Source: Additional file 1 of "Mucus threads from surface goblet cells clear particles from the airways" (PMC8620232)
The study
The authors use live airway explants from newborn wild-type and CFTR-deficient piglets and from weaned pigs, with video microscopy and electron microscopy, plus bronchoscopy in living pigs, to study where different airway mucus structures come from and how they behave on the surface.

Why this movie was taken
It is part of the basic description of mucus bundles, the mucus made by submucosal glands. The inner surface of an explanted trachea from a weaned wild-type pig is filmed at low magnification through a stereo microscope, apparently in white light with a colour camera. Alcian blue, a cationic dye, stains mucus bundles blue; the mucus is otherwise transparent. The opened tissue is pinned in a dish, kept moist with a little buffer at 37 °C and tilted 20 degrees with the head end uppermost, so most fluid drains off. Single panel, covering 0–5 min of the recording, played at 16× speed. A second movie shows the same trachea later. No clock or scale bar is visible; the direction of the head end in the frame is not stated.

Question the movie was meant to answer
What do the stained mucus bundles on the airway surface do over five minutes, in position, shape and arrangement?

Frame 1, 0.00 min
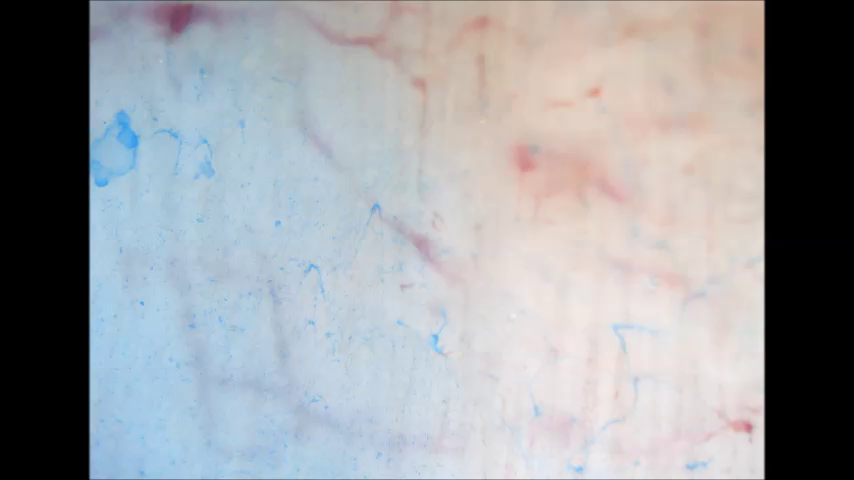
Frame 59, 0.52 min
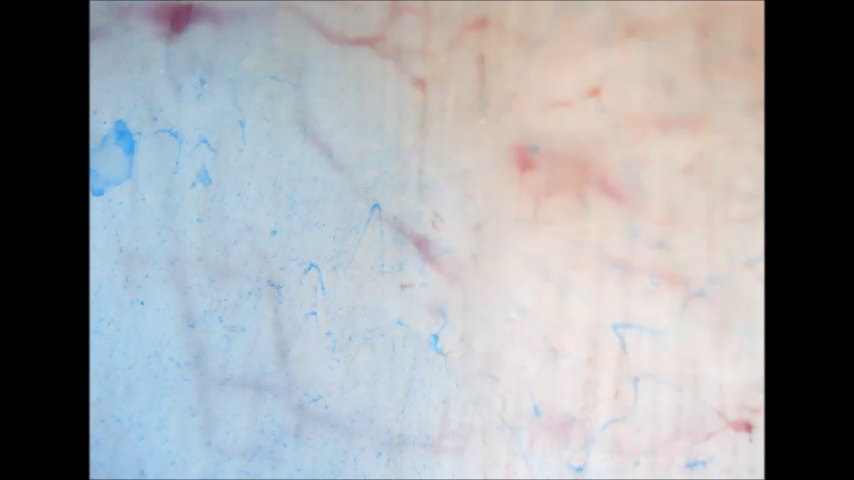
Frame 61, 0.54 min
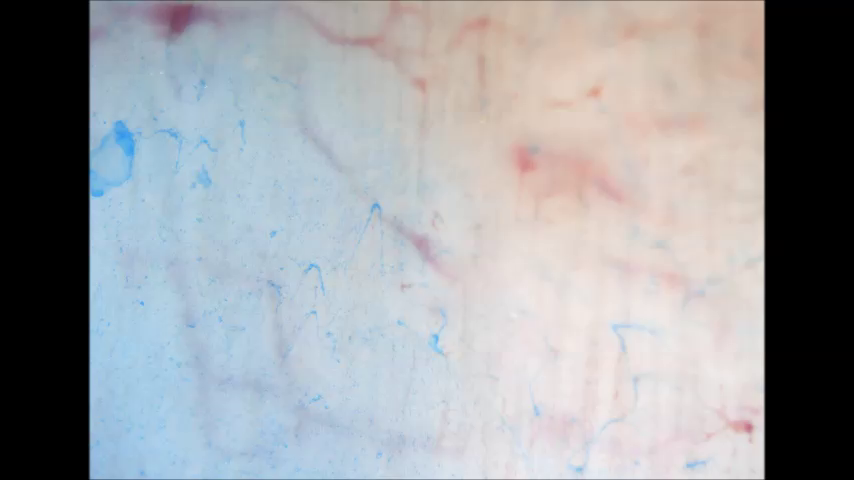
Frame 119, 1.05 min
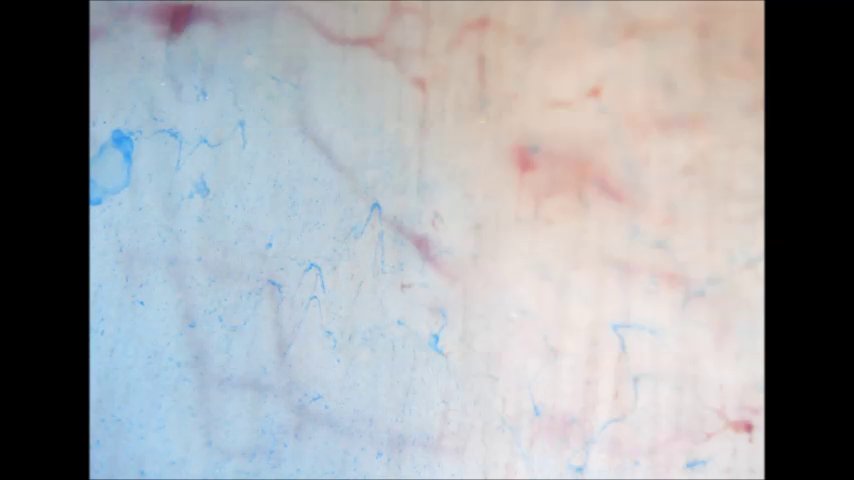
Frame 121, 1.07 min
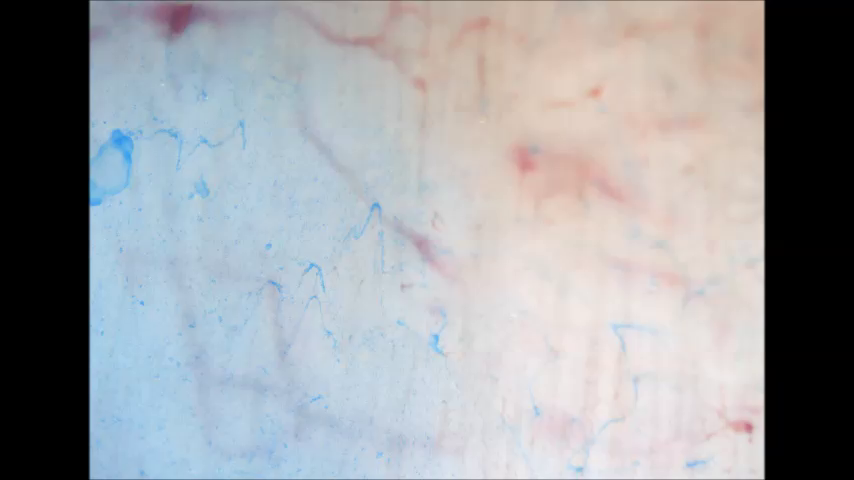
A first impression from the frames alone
A fleck and a strand move in opposite directions within the same small pocket. The rounded fleck creeps downstream through the whole movie, reaches the hook's shoulder by 2.66 min and lies inside the cup of the corner by about 4.5 min. The corner itself creeps slightly upstream, and strands right beside the fleck climb upstream. Opposing motion at this range is hard to explain by regional differences in ciliary direction or by tissue drift. Inference: direction may depend on height or contact. Strands gripping the ciliary tips could be moved one way, while mucus riding in or on the fluid film drains the other way. That would make the mucus layer mechanically stratified over very short distances. An invisible mucus thread pulling the fleck is an alternative.

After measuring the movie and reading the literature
Loose mucus drifts downhill beside climbing mucus strands
On one tilted piece of pig windpipe, a few loose blue mucus pieces slid slowly downhill within about a tenth of a millimetre of strands moving uphill, most simply because leftover fluid was still draining, though the cause was not tested.

The cause was not tested: nobody reversed the tilt, and there is no depth information. What follows separates what is seen from what is inferred.

A weaned-pig trachea lies on a 20-degree slope, head end uppermost, in a thin film of dyed buffer. Fig. 1B marks frame-up as up, so cilia should carry mucus up the image and gravity should pull loose fluid down it.

The observation holds. The rounded fleck descends throughout, 90 px down and 42 px left (about 0.5 mm), slowing in the last minute or so. It passes the hook's shoulder and lies in the open mouth of the V. Whether it touches the strand cannot be resolved. The V's corner rises about 7 px, and strand features 18-21 px away, about 0.1 mm, move up as the fleck moves down. Vessels move at most a quarter pixel, so drift is excluded.

The fleck is not alone: 4 of 4 followed loose or bulky objects went down. One, the upper fleck, halted where it met a strand. Features moving clearly down fell from 10 to 1 per survey window across the movie. In the same trachea at 13-18 min, 1-2 moved down against 11-24 up. In the authors' bead movies both directions are plain at first and descending beads become fewer: 99 to 37 in movie 3, 34 to 3-9 in movie 4. In the charcoal movie descent is nearly absent.

Drainage of surplus liquid past gripped strands is the simplest account, about 70% likely. Several measurements do not fit neatly. The fleck runs 25° off vertical; the fleck in movie 2 moves mostly sideways; descending beads in movie 3 speed up; and no thinning of the film was detected. A transparent thread or sheet remains the main rival. The first reader's standing stratified layer is unsupported: the authors put bundles above threads and say mucus forms no layer.

The source paper already reports the kind of event: after tilting, some beads drifted down with gravity and others were carried up. For this movie it reports only upward transport, and Fig. 4E shows bundle speed without direction. What remains new is small: the same behaviour in a few stained mucus pieces on one trachea. It may be useful as a caution: loose pieces soon after tilting may not report ciliary transport alone.

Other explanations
1. A transparent mucus thread or sheet pulls the fleck, about 20%. For: mucus is transparent unless stained; fleck path oblique; movie 2 fleck moves mostly sideways; balloon is tethered. Against: separated objects start at similar speed but with different headings. A sheet sliding downhill is not excluded.
2. Local ciliary direction differs or reverses, about 6%. Against: opposed features 18-21 px apart and climbing objects later in the same columns. Cilia were not imaged.
3. Standing stratification by height, beyond transient drainage, about 3%. No depth data; the authors place bundles in a higher focal plane than threads and state that mucus does not form a layer.
4. Tissue, camera or coding artefact, about 1%. Against: vessel drift at most 0.25 px.

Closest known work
PMC8620232 (opened; nearest): same tilted set-up, beads moving both ways, gravity given as cause. Left as new: the same for a few Alcian blue mucus pieces about 40 µm or more across on one weaned-pig trachea, followed next to strands.
PMC5596833 (opened by keyword): bundles move slower than and separately from the surface liquid; no downhill motion found with the words searched.
PMC10661087 (opened by keyword): same incline; model drags strands by headward flow and sticks them to threads; no downhill drainage found.
PMC13345036 (opened by keyword, preprint): only cites a 1977 gravity study, which I did not read.
PMC9060506 (search abstract only): recoil by elastic strands in CF pigs, a lead for the thread rival.

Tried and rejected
First fleck track with an upward turn after frame 480: tracker jumped to the strand, discarded. Capture of the fleck by the cup: not shown, still descending at 561. 'Never touches the strand', in my first draft: withdrawn, contact is unresolved. Film thinning from background colour: no useful change, and movie 2 has another exposure. One shared slowing for all descenders: not supported. Movie 1 pairs closer than 16 px: not relied on, several rest on 3-4 px moves.

